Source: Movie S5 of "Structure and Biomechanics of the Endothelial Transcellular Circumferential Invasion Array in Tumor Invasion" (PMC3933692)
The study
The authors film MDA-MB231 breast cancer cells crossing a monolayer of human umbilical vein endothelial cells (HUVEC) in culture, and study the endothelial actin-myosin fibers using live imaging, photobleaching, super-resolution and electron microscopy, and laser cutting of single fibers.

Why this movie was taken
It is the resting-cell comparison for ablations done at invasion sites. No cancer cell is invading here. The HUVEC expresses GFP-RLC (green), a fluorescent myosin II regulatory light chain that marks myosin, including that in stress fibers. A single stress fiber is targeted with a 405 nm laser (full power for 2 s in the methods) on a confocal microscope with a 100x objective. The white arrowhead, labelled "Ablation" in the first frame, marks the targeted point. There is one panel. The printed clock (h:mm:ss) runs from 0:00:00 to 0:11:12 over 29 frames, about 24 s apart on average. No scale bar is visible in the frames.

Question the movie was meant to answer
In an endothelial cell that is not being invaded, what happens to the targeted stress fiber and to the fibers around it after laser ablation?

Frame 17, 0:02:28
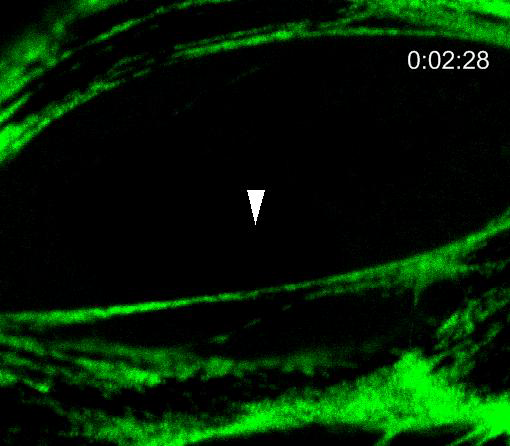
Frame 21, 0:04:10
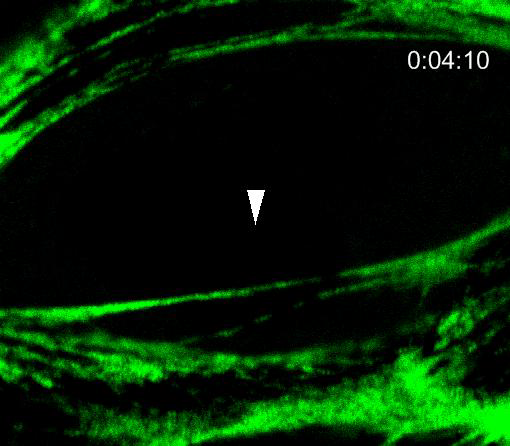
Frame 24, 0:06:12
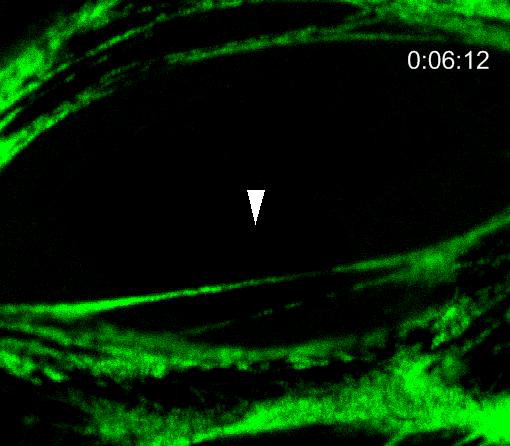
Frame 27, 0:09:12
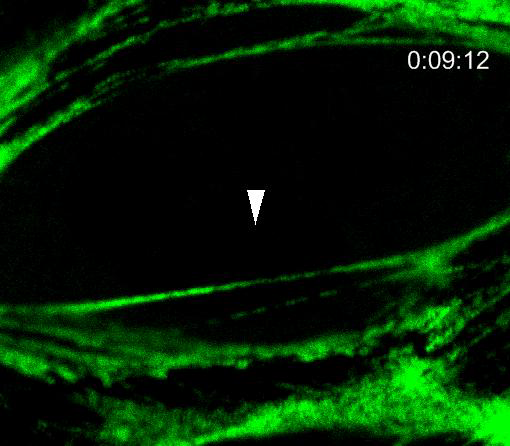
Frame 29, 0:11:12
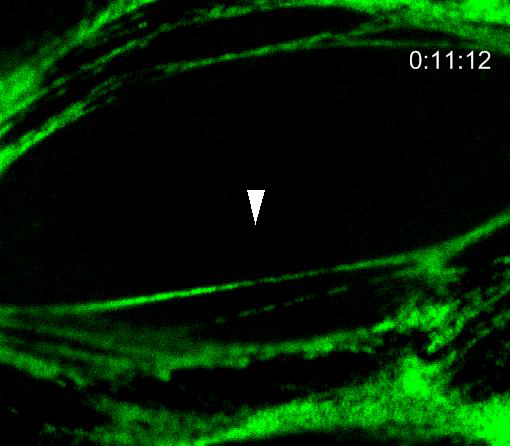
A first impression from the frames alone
The intact neighbor yields locally, then regains myosin without parting. Seen: a myosin-free gap appears abruptly between 0:02:40 and 0:03:10, its flanks move apart, it widens to about 0:05:12, and a thin beaded GFP-RLC line spans it by 0:09:12 while the flanks do not slide back together. The bundle stays aligned throughout, unlike the cut fiber. Established: fibroblast stress fibers show spontaneous strain events repaired with zyxin. Inference: actin probably persisted and new myosin assembled on it. The stretch was already thinning earlier, so the site was predisposed; whether the ablation pushed it over is open.

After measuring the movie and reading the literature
An uncut neighbouring fibre gives way, then refills
In one filmed blood-vessel cell, about three minutes after a laser cut a contractile fibre, a nearby uncut fibre suddenly lengthened at one spot and lost its visible myosin there, and myosin signal then rose again in the stretch, which stayed longer.

First, what cannot be tested here: this is one event in one cell, with myosin the only label and two frames before the cut. Actin continuity, zyxin repair and cause by the ablation are therefore open.

A stress fibre under tension need not break to relieve load; it can give way over a short segment and be patched. That is most likely what the uncut bundle in Movie S5 does. For 160 s its myosin puncta creep rightward or stay put. Between 2:40 and 3:10 the pattern changes at once: 7 of 7 tracked marks left of the site move left and 5 of 5 on the right move right. Between them GFP-RLC falls from 80 to 16 grey levels, the largest one-interval fall among 1540 window-intervals along the bundle. Marks 225 and 355 part from 130 to 168 px by 9:12, then return slightly to 163.5, a net lengthening of about 2 um. Neither focus nor bleaching moves flanks in opposite directions. The first reader's observation stands, except that the thinnest part of the bundle lay 60 px to the left and did not fail.

The refill is real as signal. Integrated between moving marks it rises 55% from 5:12 to 11:12, while a control stretch is flat and the upper bundle dims. Against a simple 'new myosin' reading, one bead is a dim punctum that survived the event, the gap recovers only about half its brightness, and some of the 9:12 step may be focus. Clipped background also hides weak myosin.

The form matches fibroblast strain sites: thinning, lengthening of a few micrometres, restoration as striated fibre (PMC3749209). This one is slower, about 2 min. Myosin velocity steps read as structural failure are also known. Partial rupture with a parallel strand carrying the load, and sliding strands, remain possible.

The one scorable neighbour in another ablation movie, in S3, shows immediate dimming under the laser but no delayed gap. So 0 of 1 repeats, and collateral exposure is a real concern, although S5's neighbour shows no local mark. Movie S2 has the unrepaired relative, a denuded fibre that breaks.

The paper does not describe the resting-cell event. Fig 5C shows it unremarked, with its last two panels apparently exchanged: '12:05' matches about 4:10 in the movie, gap open, and '04:02' matches the last frame, refilled. A reader of the figure would infer late breakage instead of recovery. What is added is one endothelial, myosin-labelled example in an uncut neighbour.

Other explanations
1. Focus excursion as the cause of the gap: rejected (about 4%), since 12 of 12 marks part in opposite directions and top-bundle sharpness is steady. Focus could contribute to the f27 step in refill, as the right control rises 16% there.
2. Partial rupture, load carried by a parallel strand, or complete break of the imaged strand with actin regrowth: not excluded without actin; about 25%, overlapping the strain-site reading. The cut fibre's ends left the field within about 70 s, whereas this gap opened ~2 um and stopped.
3. Overlapping strands sliding apart: partly plausible, since the lower right strand peels away and may explain early dimming; does not explain the sudden left reversal; about 15%.
4. Collateral 405 nm damage: in S3 a neighbour dimmed at once under the target (to 0.64 of the median change), so collateral exposure does occur there. In S5 the neighbour shows no such local mark (about 10-15% fall at f3 both under the target and at the later site), and the site is 4-5 um away; about 10% as a contributor.
5. Refill by spreading or flank return: the flanks stay apart except for a 4.5 px late return, and integrated signal rises; not the main source, though a surviving punctum contributes.
6. Coincidence with the ablation (spontaneous event): not excluded; strain events occur unprovoked in fibroblasts.

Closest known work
Nearest, PMC3749209 (passages opened): spontaneous fibroblast strain sites scored with flanking marks, thinning, 2-5 um lengthening, restoration as striated fibre. Same form; it uses actin and LIM-protein labels in unperturbed fibroblasts. What is left as new: one myosin-labelled example in an endothelial cell, in an uncut neighbour of a cut fibre, with net myosin signal gain.
PMC5477492 (passages opened): myosin kymographs with abrupt velocity steps read as structural failure and discrete extension; triggered by local RhoA activation.
PMC11118565 (passages opened): laser-elicited strain sites with actin recovery often from the core; the irradiated bundle itself responds.
PMC3933692 (source): myosin-denuded fibre at an invasion pore that breaks, no repair.
PMC2954498 (Smith 2010) is not openly available; known only by citation.

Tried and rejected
Drift, top-bundle sharpness and bleaching did not explain the gap; one drift estimate at f16 is an outlier. 'Thinnest stretch failed' was rejected. My earlier wording that all peaks in the gap are new was withdrawn: one is a surviving punctum. My earlier wording that flanks never return was narrowed: 4.5 px late return. S3's neighbour, measured, shows collateral dimming at the shot but no delayed gap; S4 not scorable. The upper bundle shows slow drift only, by eye. Searches for yielding in neighbours of cut fibres and myosin re-entry at strain sites found no direct match in open titles and abstracts.

